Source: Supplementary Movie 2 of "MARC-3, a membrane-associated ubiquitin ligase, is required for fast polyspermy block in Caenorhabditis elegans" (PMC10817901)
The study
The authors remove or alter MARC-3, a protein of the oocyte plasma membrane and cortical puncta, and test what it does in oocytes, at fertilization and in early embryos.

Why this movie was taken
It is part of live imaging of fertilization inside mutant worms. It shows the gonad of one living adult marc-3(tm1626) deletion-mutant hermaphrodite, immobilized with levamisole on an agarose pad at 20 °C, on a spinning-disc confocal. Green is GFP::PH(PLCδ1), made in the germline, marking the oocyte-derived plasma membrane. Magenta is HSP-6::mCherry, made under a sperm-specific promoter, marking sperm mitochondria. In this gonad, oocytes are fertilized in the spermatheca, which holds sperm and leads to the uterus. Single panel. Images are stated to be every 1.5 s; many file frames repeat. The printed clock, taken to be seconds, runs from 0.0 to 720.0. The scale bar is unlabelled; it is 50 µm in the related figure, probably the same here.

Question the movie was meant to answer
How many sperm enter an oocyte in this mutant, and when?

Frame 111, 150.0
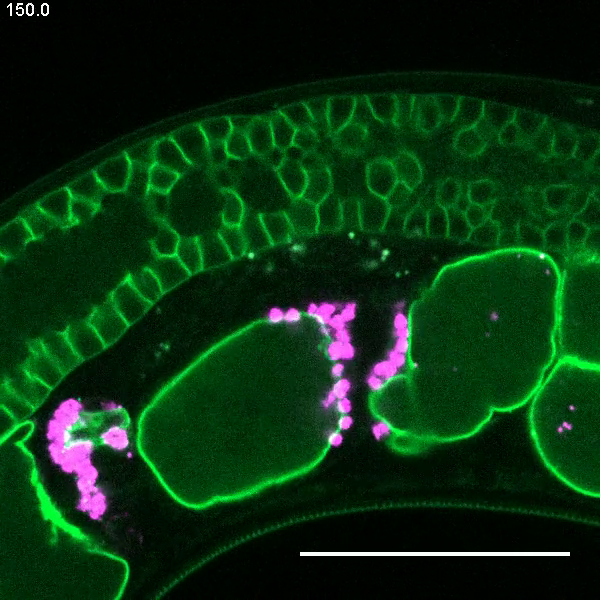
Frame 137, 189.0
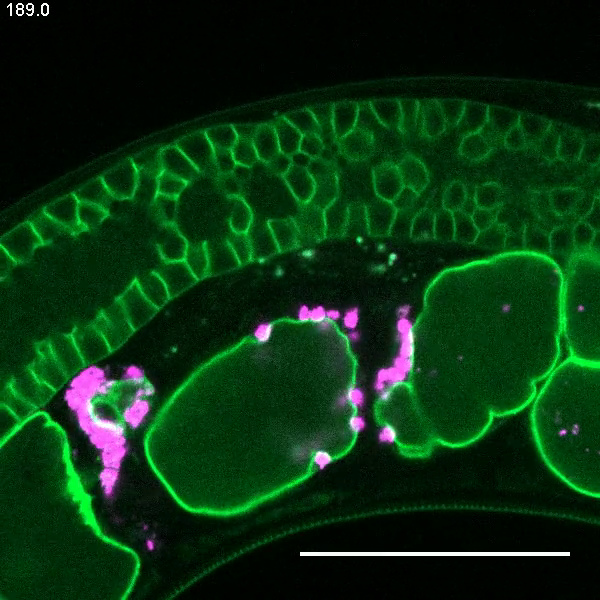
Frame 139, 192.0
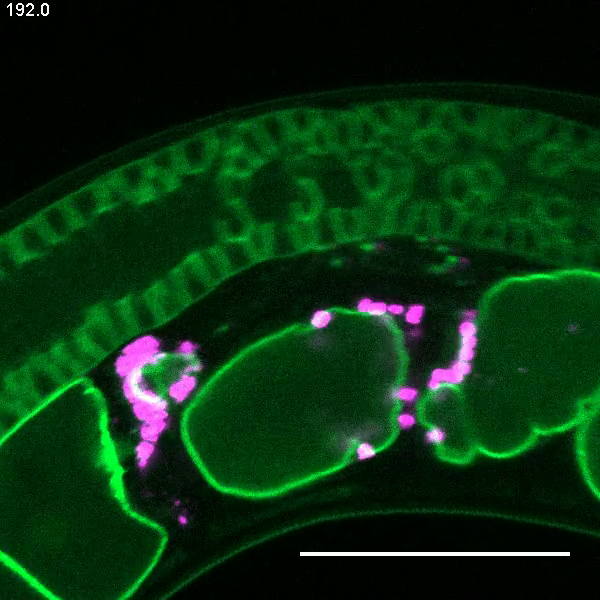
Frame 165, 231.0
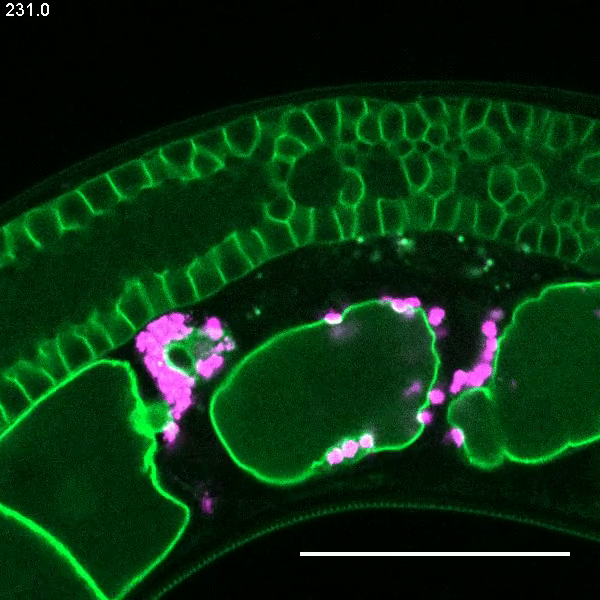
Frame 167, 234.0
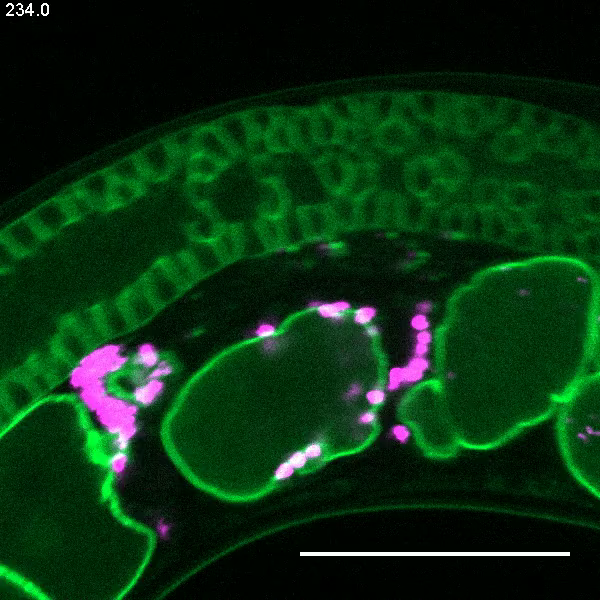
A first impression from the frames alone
After two early entries, many sperm stay in contact for minutes without entering. Seen: compact sperm sit against GFP::PH on the shoulder, lower flank and rear from 150 to 720 s. They stay compact, and those that seem internal return to the outside. Inference: this egg may lack only an early block and keep a later one, so MARC-3 could act in a short window. Alternatives are that these sperm are not fusion competent, or that only the leading surface accepts sperm. A single plane could miss entries.

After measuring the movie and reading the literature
Leftover sperm cling to the egg without entering
In the one mutant egg filmed, two sperm entered and about five to ten others were seen on its surface at any time over the next ten minutes with no further entry visible, which fits the source paper's own claim that an early barrier is lost and a later one kept, but does not test it.

A worm egg normally admits one sperm. In this marc-3 mutant, one egg enters the spermatheca at about 108 s and ends up with two sperm inside. The first reader noticed that many others stay on its surface and proposed that only an early barrier is missing.

What this movie cannot test comes first. It has one plane and one egg, and there is no wild-type movie, no test of sperm competence and no later oocyte. The one available comparison speaks against reading non-entry as proof of a late barrier: in the egg-3 movie, where that barrier is defective, sperm also remain outside.

The observation holds for the group. About ten compact sperm touch the outline at 144-190 s and nine at 190-300 s, falling to about five at 495-720 s. Individual sperm were not followed throughout; three at the rear are followed for the last 99 s and move about 1 micrometre. Two scattered groups of sperm mitochondria lie inside at the leading end.

Most sperm that appear internal are probably on the surface. Two of two bright lower-flank groups carry about 63 units of extra green membrane signal, against 21-28 in four measurements of true clusters. A dim speck and two small or edge-affected objects did not separate cleanly. One further sperm was displaced by stage motion between separately exposed colours. Automatic segmentation also flagged deep bright peaks that I did not check one by one. Repeated frames do not explain the result.

The interpretation fits, but its support comes from the paper. Second entries occurred within 12 s in six of six timed marc-3 eggs and at 198-238.5 s in four of four egg-3 eggs; marc-3 eggs have a chitin layer; the double mutant is worse than either single. Yet 29 of 38 marc-3 and 18 of 25 egg-3 eggs showed no second sperm, so many sperm fail whichever barrier is missing. Low fusion chance remains a serious rival.

The paper states the same conclusion, that MARC-3 and EGG-3 run the fast and slow blocks in turn. Figure 6 prints frames of this movie with the surface sperm visible, and its scheme draws sperm outside while the shell forms. Related work saw a late calcium wave in the uterus after egg-3 RNAi and says sperm are routinely carried out with the egg.

Left over are a count on one egg and a gap: none of ten timed second entries falls between 12 and 198 s. With so few events this cannot be told from low fusion chance. The finding is real, ordinary and already the source paper's conclusion.

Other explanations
1. Low fusion chance per sperm, or sperm not competent: about 30% as the main cause. For: sperm stay outside in egg-3 too, and most mutant eggs of both kinds gain no second sperm. Against: some late sperm do enter egg-3 eggs, and a late calcium wave occurs in the uterus after egg-3 RNAi. Untested here.

2. Only the leading surface accepts sperm: about 10%. For: both clusters lie at the leading end of this egg. Against: sperm also sat at the leading edge and shoulder without entering, and the arrow in the egg-3 movie marks a late sperm on the lower flank.

3. A missed further entry: about 5%. For: one plane, stage motion, one cluster seen only from about 318 s, deep peaks flagged automatically, one dim speck without clear membrane signal. Against: no third dispersed cluster in inspected frames to 720 s.

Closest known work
Nearest: PMC10817901 (opened): same movie and same conclusion. What is left as new is only a count of sperm on one egg.

PMC10655868 (opened): late calcium wave in the uterus after egg-3 RNAi; says sperm are routinely pushed into the uterus and crawl back. Same late-entry idea; no marc-3, no contact timing.

PMC5603424 (passages opened): eggshell review; polyspermy with loss of EGG-3/4/5, with EGG-3's role called controversial.

PMC13042291 (passages opened): 26% polyspermy in egg-1 egg-2 deletions; no timing of leftover sperm in the passages read.

PMC7900825 (opened): live sperm-oocyte fusion imaging with GFP::PH eggs; fusion-defective sperm; no polyspermy block.

PMC11288632 (passages opened): paternal mitochondria stay together as a cloud after entry, which supports counting clusters; notes that outside sperm can overlap the embryo in projections. No block measured.

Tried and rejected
Third entry: not found in inspected frames, but not excluded outside the plane. Automatic deep peaks were not all checked one by one; those inspected were surface sperm or motion shifts.

Repeated-frame artefact: the holds are brief and do not create the persistence.

Segmentation: the first run returned nothing; the second leaked late; a watershed replaced it for 495-720 s.

My earlier statement that four rear sperm moved 12 px or less was too strong: three are followed cleanly, the fourth is ambiguous.

Next-oocyte fertilization: not filmed. The Takayama and Onami paper was not found.

